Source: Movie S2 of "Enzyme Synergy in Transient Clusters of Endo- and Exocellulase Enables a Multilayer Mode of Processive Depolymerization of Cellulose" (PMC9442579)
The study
The authors use fast atomic force microscopy (AFM) in liquid to watch cellulose-degrading enzymes of the wood-degrading fungus Trichoderma reesei act on single crystalline bacterial cellulose fibres adsorbed on graphite. The dispersed enzyme system includes exocellulases, which cut processively from chain ends, and endocellulases, which cut inside chains. No cells are present.

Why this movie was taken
It follows fibrils at high time resolution with dispersed T. reesei cellulases (apparently the whole enzyme mixture), in tapping mode at 35 °C, at up to about 2 frames per second. No fluorescent marker is used. The upper strip appears to be the height image (dark low, white high; the printed colour scale reads 11 nm in the first frame and 6 nm in the last) and the lower strip the amplitude image. The changed scale and position suggest more than one sequence; this is not certain. The clock reads 00:00:48 first and 00:03:40 last, probably h:min:s. Scale bar 100 nm.

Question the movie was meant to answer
How are the enzymes arranged on a fibril, and how does the fibril change, over time?

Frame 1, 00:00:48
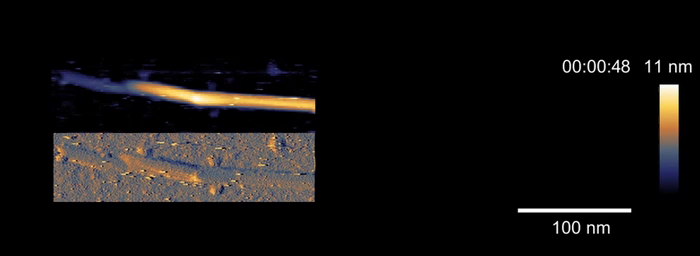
A crystalline bacterial cellulose fibril lies on graphite in the presence of *T. reesei* cellulases. It is a bundle of parallel glucan chains packed tightly by hydrogen bonding and stacking, so enzymes reach only its surface and ends. From other work, exocellulases (Cel7A from reducing ends, Cel6A from non-reducing ends) thread a chain into a tunnel and release mostly cellobiose as they move along it. Endocellulases cut inside accessible or disordered chains, creating new ends for them. The fibril should therefore lose chains layer by layer, and the experiment asks where enzymes sit on it and whether it thins, shortens or splits.

At 48 s the fibril is continuous but uneven. A tall segment, roughly 8–10 nm by the height scale, slopes down over several tens of nanometres to a segment only about 2.5–3 nm high that runs on for some 55 nm. That slope means many chains stop there, offering a cluster of ends to exocellulases. Digestion may have made it, but a natural taper or a bundle ending would look the same. The tall segment bends at its highest point, which could be a strained, less ordered site or could carry bound protein. Low particles beside the fibril are probably adsorbed enzymes; no individual enzyme can be identified on the fibril yet.

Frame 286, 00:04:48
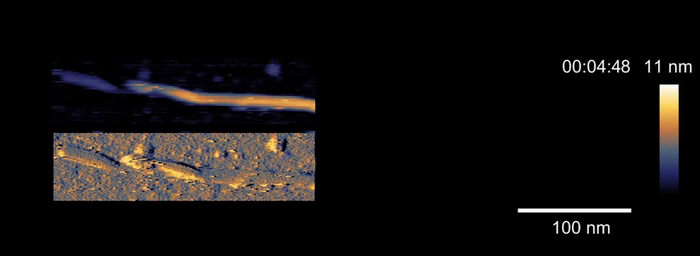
The enzymes are degrading the fibril at two places: the step is being eaten back and the tall segment is thinning. Up to about 2:16 the step mostly slopes more gently, as expected if chains are removed from their exposed ends. From 2:39 it turns ragged, with small protrusions that change between frames, probably clustered cellulases, loosened chains or both. At 3:09 a rounded lump about 6 nm high covers the lower edge of the slope; it is gone in the next image, and a dip from about 3 to 1–2 nm now nearly separates the low segment. Material bridges the dip again for a time around 4:10–4:33, but the dip is back at 4:48. By then full height begins roughly 30 nm further back, while the low segment keeps its height. Neighbouring adsorbed particles stay put, so drift does not explain this.

The bend's high point falls from about 10.5 to 7–7.5 nm, whereas the stretch beyond it loses only about 1 nm, to 7.5–8 nm. Chains are therefore being stripped from the surface too, but most heavily at the bend. In other AFM work single Cel7A molecules average 3–7 nm per second (PMC8390518); this retreat, near 0.1 nm/s, probably reflects many chains being removed in turn. Endocellulase cuts may supply new ends, but none is resolved.

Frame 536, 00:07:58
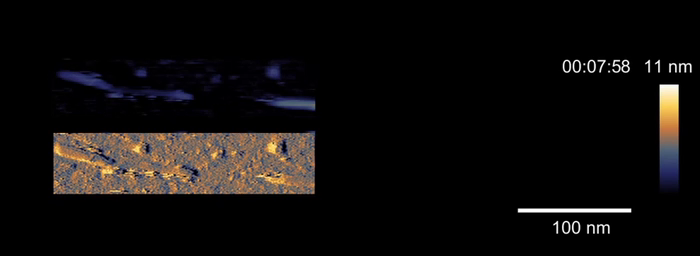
The cellulases now remove the tall segment quickly along its length, then more slowly through its thickness, with a cluster on its front in both phases. Between 4:48 and 5:49 the full-height front retreats by roughly 80 nm, about 1.3 nm/s on average, while the segment behind it stays about 7–7.5 nm high. A small raised cap rides on the front at 5:03–5:11, and the front leaves a strip about 2–4 nm high.

Between 5:18 and 5:26 the front jumps back some 35 nm, about 4–5 nm/s, and opens a gap of similar length down to graphite, cutting the fibril in two. In the same image, and at 5:34, a rounded knob wider than the fibril and 2–3 nm taller covers the new front. It is probably a crowd of cellulases, perhaps with splayed chains. Many chains are therefore being removed nearly together; endocellulase cuts or tip-assisted breakage could have helped.

By 5:41 that knob has shrunk away and the front almost stalls, moving only about 15 nm more. From 6:19 the segment behind it thins from about 7.5 to 4.7 nm by 7:05, and reaches about 4.4 nm by 7:58. A second knob, about 6–6.5 nm high, sits on the end at 6:57–7:20 and is gone at 7:58. The low remnants shrink little, so perhaps their graphite-bound chains offer few accessible ends.

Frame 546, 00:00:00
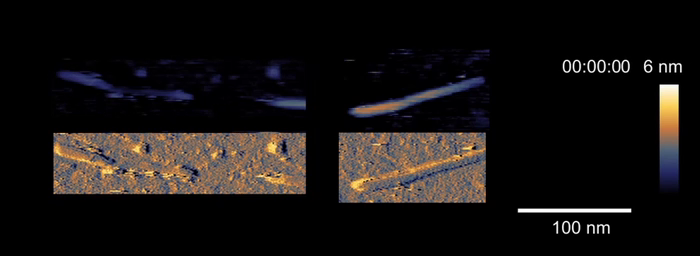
The movie now turns to a second cellulose fibril with its own clock. The first fibril is held on its last image, so its lack of change says nothing about enzyme activity.

This fibril is thinner than the first one was at its start, even though the finer 6 nm scale makes it look bright. It has one free, blunt end in view and extends about 110 nm to the edge of the scan. The roughly 40–45 nm nearest the free end stands about 3.3–3.6 nm high, and the rest about 2–3 nm. That difference of about 0.5–1 nm next to the step probably means one or two extra chain layers end partway along, offering exocellulases ends at the step as well as at the tip. Bound enzyme could add height, but the smooth surface shows no separate molecules. Brief streaks beside the fibril may be loosely held, mobile cellulases. No digestion can be judged yet, and zero on the clock need not mark enzyme addition.

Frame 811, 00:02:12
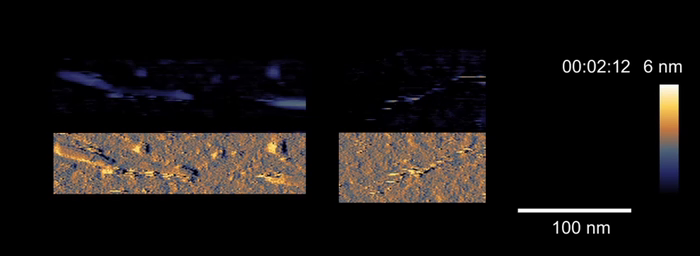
The enzymes first thin this fibril, then a cluster consumes it from the free end. Up to 1:34 it keeps its length, but by 1:04 the taller stretch near the free end has dropped from about 3.3–3.6 nm to 2.3–2.5 nm, so its extra chain layers have largely gone, and by 1:34 most of the fibril reads about 2 nm. Small, changing particles sit against its flank about 35 nm from that end, close to the step, and are probably cellulases or loosened chains; at 0:49 one reaches the top of the height scale.

At 1:27 a knob about 5 nm high and 20 nm wide covers the free end, probably several cellulases and perhaps splayed chains. It is still there at 1:34. At 1:42 material about 3–3.5 nm high covers the first 40 nm or so. By 1:50 a compact cluster sits about 70 nm further in, with only fragments behind it and an intact fibril ahead. The front has thus moved with the cluster, at roughly 7 nm/s in this last step, near the upper end of the 3–7 nm/s averages reported for single Cel7A (PMC8390518). By 1:57 the remaining stretch in view is gone too. The gradual approach from one end fits processive digestion by a group of exocellulases; breakage or detachment helped by the tip could have sped the final loss. Low fragments along the old track shrink to unstable streaks by 2:12, probably loose chains or enzymes.

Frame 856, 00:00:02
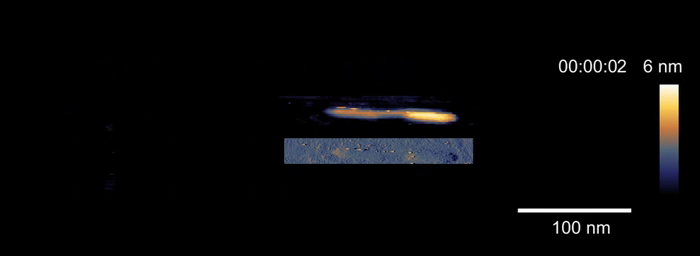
The second fibril is almost gone, and the movie then turns to a third fibril with its own clock. At 2:20 only a low patch about 15 nm across, a few streaks and a small particle at the scan edge mark the second one's track. They are probably leftover chains, enzymes or both. The image then stays fixed while the clock runs on, so later stability means nothing about enzyme activity.

The third fibril is a short piece about 115 nm long with both ends in view, so exocellulases could enter from either. In cellulose I the chains run parallel, so one end should suit Cel7A and the other Cel6A, but the image cannot say which. About 45 nm at one end stands roughly 5.5 nm high, the rest about 3–3.5 nm, lowest at a waist beside the step. Earlier digestion or natural layering could explain this. Tiny bumps along the thinner part may be cellulases, but nothing yet shows them moving or digesting.

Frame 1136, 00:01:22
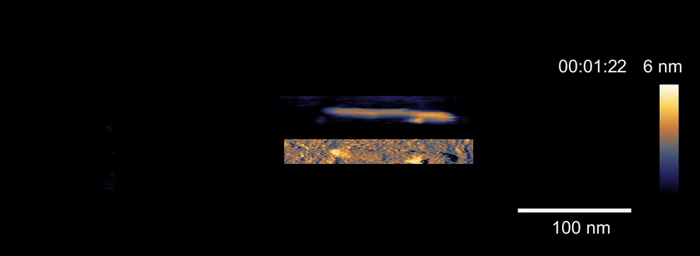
The enzymes strip the third fibril's surface while leaving its length intact. The taller end segment falls from about 5.5 nm to 4.3 nm by 0:50 and about 4 nm by 1:22. Since chain layers in cellulose I lie roughly 0.4–0.6 nm apart, that is probably about three layers lost. The thinner part holds at about 3.5 nm until about 1:14 and then reads about 3.1 nm, so it may have lost a layer as well. The step therefore shrinks from about 2 nm to about 1 nm but does not disappear, and the waist becomes less distinct because its neighbours come down toward its height. Both ends stay put at about 115 nm, so chains are probably being drawn from ends at the step or at the surface of the taller segment, not from all layers at the tips together.

Cellulases also seem to come and go. At 0:47–0:48 a two-lobed cluster covers the thin end, but at 0:49 it has gone, and after another brief visit at 0:50 the end is intact. Those molecules, if enzymes, probably bound without starting a productive run; in other work most bound Cel7A molecules stay static and leave without moving (PMC8390518). At 1:22 a new bump sits on the flank beside the step, perhaps a few enzymes or a lifted chain bundle.

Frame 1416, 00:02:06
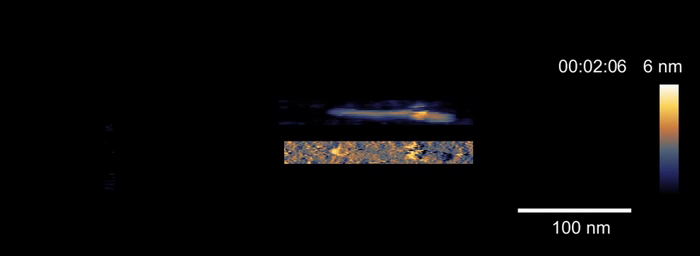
Cellulases now visit the third fibril repeatedly without yet destroying it. The bump beside the step at 1:22 is gone a second later. The flank stays mostly clear until a similar bump appears at 1:32–1:33 about 25 nm nearer the thin end; a small one is beside the step again at 1:34, and the flank is clear by 1:44. With about 8 s of mostly bare flank between the first two, these are better read as separate short binding events than as one enzyme sliding along.

From 2:02 the visits become denser. Two bumps sit on the flank at 2:02–2:03, about 25 nm apart, and from 2:04 a larger cluster sits at the step, reaching 5–6 nm at 2:05. At 2:06 it is smaller and streaky and straddles the fibril. It probably contains several unsteady enzymes, perhaps with lifted chains, drawn to ends or disorder there.

Both ends hold at about 115 nm while the surface keeps thinning. The thin part falls from about 3.1 to 2.6–2.8 nm, probably about one chain layer, and the tall segment from about 4 nm to 3–3.5 nm. Part of the dip around 2:00 is undone from 2:02, when the background rises, but the thin part does not regain its earlier height. A slight step persists.

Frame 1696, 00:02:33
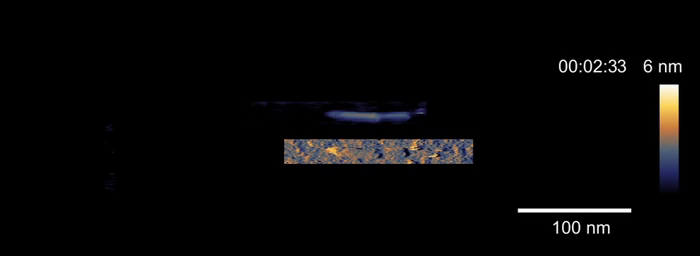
Cellulase clusters now cut the third fibril short, leaving notches where they have worked. At 2:08 the cluster has left the step, and the fibril there has dropped from about 3 to 2 nm. A new cluster about 4 nm high then appears on the flank about 50 nm from the thin end, and at 2:09 similar material covers about 40 nm of the middle. By 2:11 this has cleared, leaving a second notch about 45 nm from the thin end and lowering the stretch between the notches by about 0.5 nm, probably one layer of chains, while a compact cluster again sits at the step. It could be the same group moving along or another one binding.

From 2:11 to 2:15 the cluster straddles the base of the tall end at about 4–5 nm and shifts roughly 10 nm outward. At 2:13 the tall end beyond it drops from about 3.3 to 2.6 nm. At 2:16 one image shows the cluster standing almost alone, with little fibril left on either side of it, and the next shows only streaks. The whole 35–40 nm segment is lost within about a second, far faster than single Cel7A moves, so the weakened piece probably broke at the step notch and detached, with simultaneous digestion, endocellulase cuts or tip force contributing.

The remaining 75 nm keeps its length and inner notch through 2:33, about 2.5 nm high and slightly lower beyond the notch. The fresh end, at the step notch, does not start a visible retreat.

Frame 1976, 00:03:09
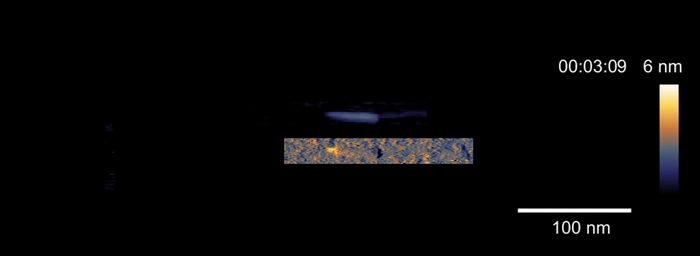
Cellulases now remove the third fibril's outer part, stopping at the notch. At 2:44 a particle sits beside the thin end, and by 2:48 bumps about 3–4 nm high cover that end, the flank near the notch and the outer segment. At 2:51 only the outer segment carries a cluster, and one flank next to the notch is already missing. By 2:53 most of that roughly 28 nm segment has gone, and by 2:55 all its main thickness; at 2:58 a cluster lies near its former outer end.

Exocellulases probably used chain ends exposed at the notch and stripped one side first. The loss took only a few seconds, so several enzymes acting together or detachment of a weakened piece are both possible.

A narrow strip about 0.5 nm high remains, probably a single graphite-bound chain layer. It runs on past the old outer end to the edge of the scan, so a similar layer probably also survives where the tall end broke away. The other segment keeps its length of about 45 nm through 3:09, so the notch probably marked a real break between chains. It is not untouched, however: it drops from about 2.6 to 2.3 nm and its thin end narrows, so the clusters that visited it may have removed a little material from its surface and flank.

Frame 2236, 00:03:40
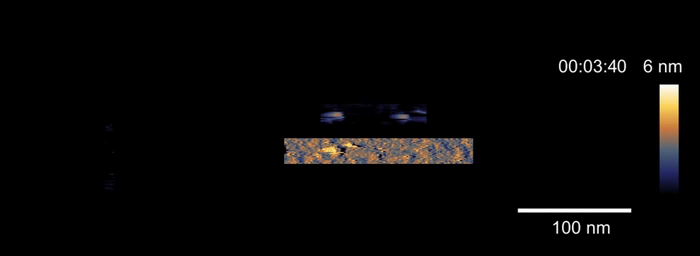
Cellulases now finish off the third fibril's last segment, slowly from the thin end and then very fast through its thickness. From 3:09 to 3:32 the thin end sharpens further to a taper because one flank draws back, while the notch end stays blunt and fixed. Clusters about 4 nm high sit briefly on the thin end at 3:16 and 3:24 and leave again. This suggests that exocellulases remove surface chains from one side there, a little at each visit.

At 3:33–3:35 a longer-lasting cluster about 4 nm high spreads over the half of the segment nearest the thin end. When it shrinks, the segment has shortened from about 45 to 35–40 nm. Under further streaks and small clusters it then drops from about 2 nm to 1 nm high by 3:38, perhaps two chain layers, and is gone by 3:40. Loss of whole layers in seconds points to several enzymes stripping chains in parallel, or to weakened chains detaching, perhaps helped by the tip.

Two clusters roughly 3 nm high remain, one at the former thin end and one on the low strip beyond the notch. They are probably cellulases with leftover chains. A remnant under 1 nm could escape detection.

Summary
Cellulose chains pack into a crystalline fibril, leaving only surfaces, ends and defects open to enzymes. From other work, endocellulases make new chain ends and exocellulases thread chains from ends, releasing mostly cellobiose. The movie shows three fibrils, each with its own clock.

In the first, the slope at its end retreats slowly (about 30 nm by 4:48) while the bend falls from about 10.5 to 7–7.5 nm. The front then retreats about 80 nm by 5:49, with a jump and a gap at 5:26 under a large knob. It nearly stalls while the segment behind falls from about 7.5 to 4.4 nm by 7:58.

The second loses its taller layers by 1:04. A knob on its free end at 1:27–1:34 becomes a cluster at a front about 70 nm further in by 1:50, and the fibril is fragments by 1:57.

The third keeps its length of about 115 nm until 2:15 while its tall segment drops from about 5.5 to 3–3.5 nm and the rest from 3.5 to about 2.7 nm. It then loses pieces abruptly at 2:16 and 2:51–2:55, and its last segment by 3:40. Digestion therefore combines slow surface stripping with short bursts of local removal at probable enzyme clusters.

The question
The movie answers partly. The change in the fibrils is clear: they thin, develop fronts, notches and gaps, and disappear piecewise (first fibril 0:48–7:58; second 0:00–2:12; third 0:00–3:40).

Enzyme arrangement is less clear. Probable cellulases appear as scattered bumps that last a second or so and as temporary clusters at ends, steps, flanks and the notch, with no lasting even coat. Some clusters move with a retreating front (first fibril 5:03–5:34; second 1:27–1:50). Examples on the third fibril are at 0:47–0:48, 2:04–2:16, 2:48–2:51 and 3:33–3:35. No label separates enzyme from lifted chains or exo- from endocellulases, and smooth regions could carry unresolved enzymes.

There is no enzyme-free control, so tip damage cannot be excluded. In the same study's companion movies, Cel7A alone thins fibrils only slowly over about two hours, and adding the endocellulase Cel7B speeds the loss sharply. That fits cooperation between enzyme types as the source of the bursts here. Another Cel7A-alone movie, described as showing no clustering, has the AFM tip marked where a fibril bundle is displaced, so tip effects are real.

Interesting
1. Clusters precede or ride with sudden losses (first fibril 5:26; second 1:27–1:57; third 2:11–2:16, 2:48–2:55 and 3:33–3:40), yet the third fibril's 0:48, 3:16 and 3:24 clusters left the end largely intact. Crowding may favour breakdown only where ends or disorder exist, or only when exo- and endocellulases meet. Fairly sure of the pattern, unsure of cause. Test: fluorescently labelled exo- and endocellulases with simultaneous AFM, varied tip force, and catalytically inactive mutants.

2. Clusters leave notches, and later losses stop there. The third fibril's step notch, left at 2:08, becomes its new end at 2:16; the notch made by 2:11 marks where loss stops at 2:55. Each may be a real break between chains, isolating one segment from its neighbour's ends. Fairly sure of the sequence, less sure why. Test: compare notch formation with purified Cel7A, Cel6A and endocellulases.

3. Low strips outlast taller material on the first fibril (still present at 7:58) and along the third's old track, where the strip is only about 0.5 nm high. Chains against graphite may offer few accessible ends, or the strips may be adsorbed enzyme, though 0.5 nm is thin for protein. Tentative. Test: repeat on mica or suspended fibrils, and add fresh enzyme or an endocellulase.

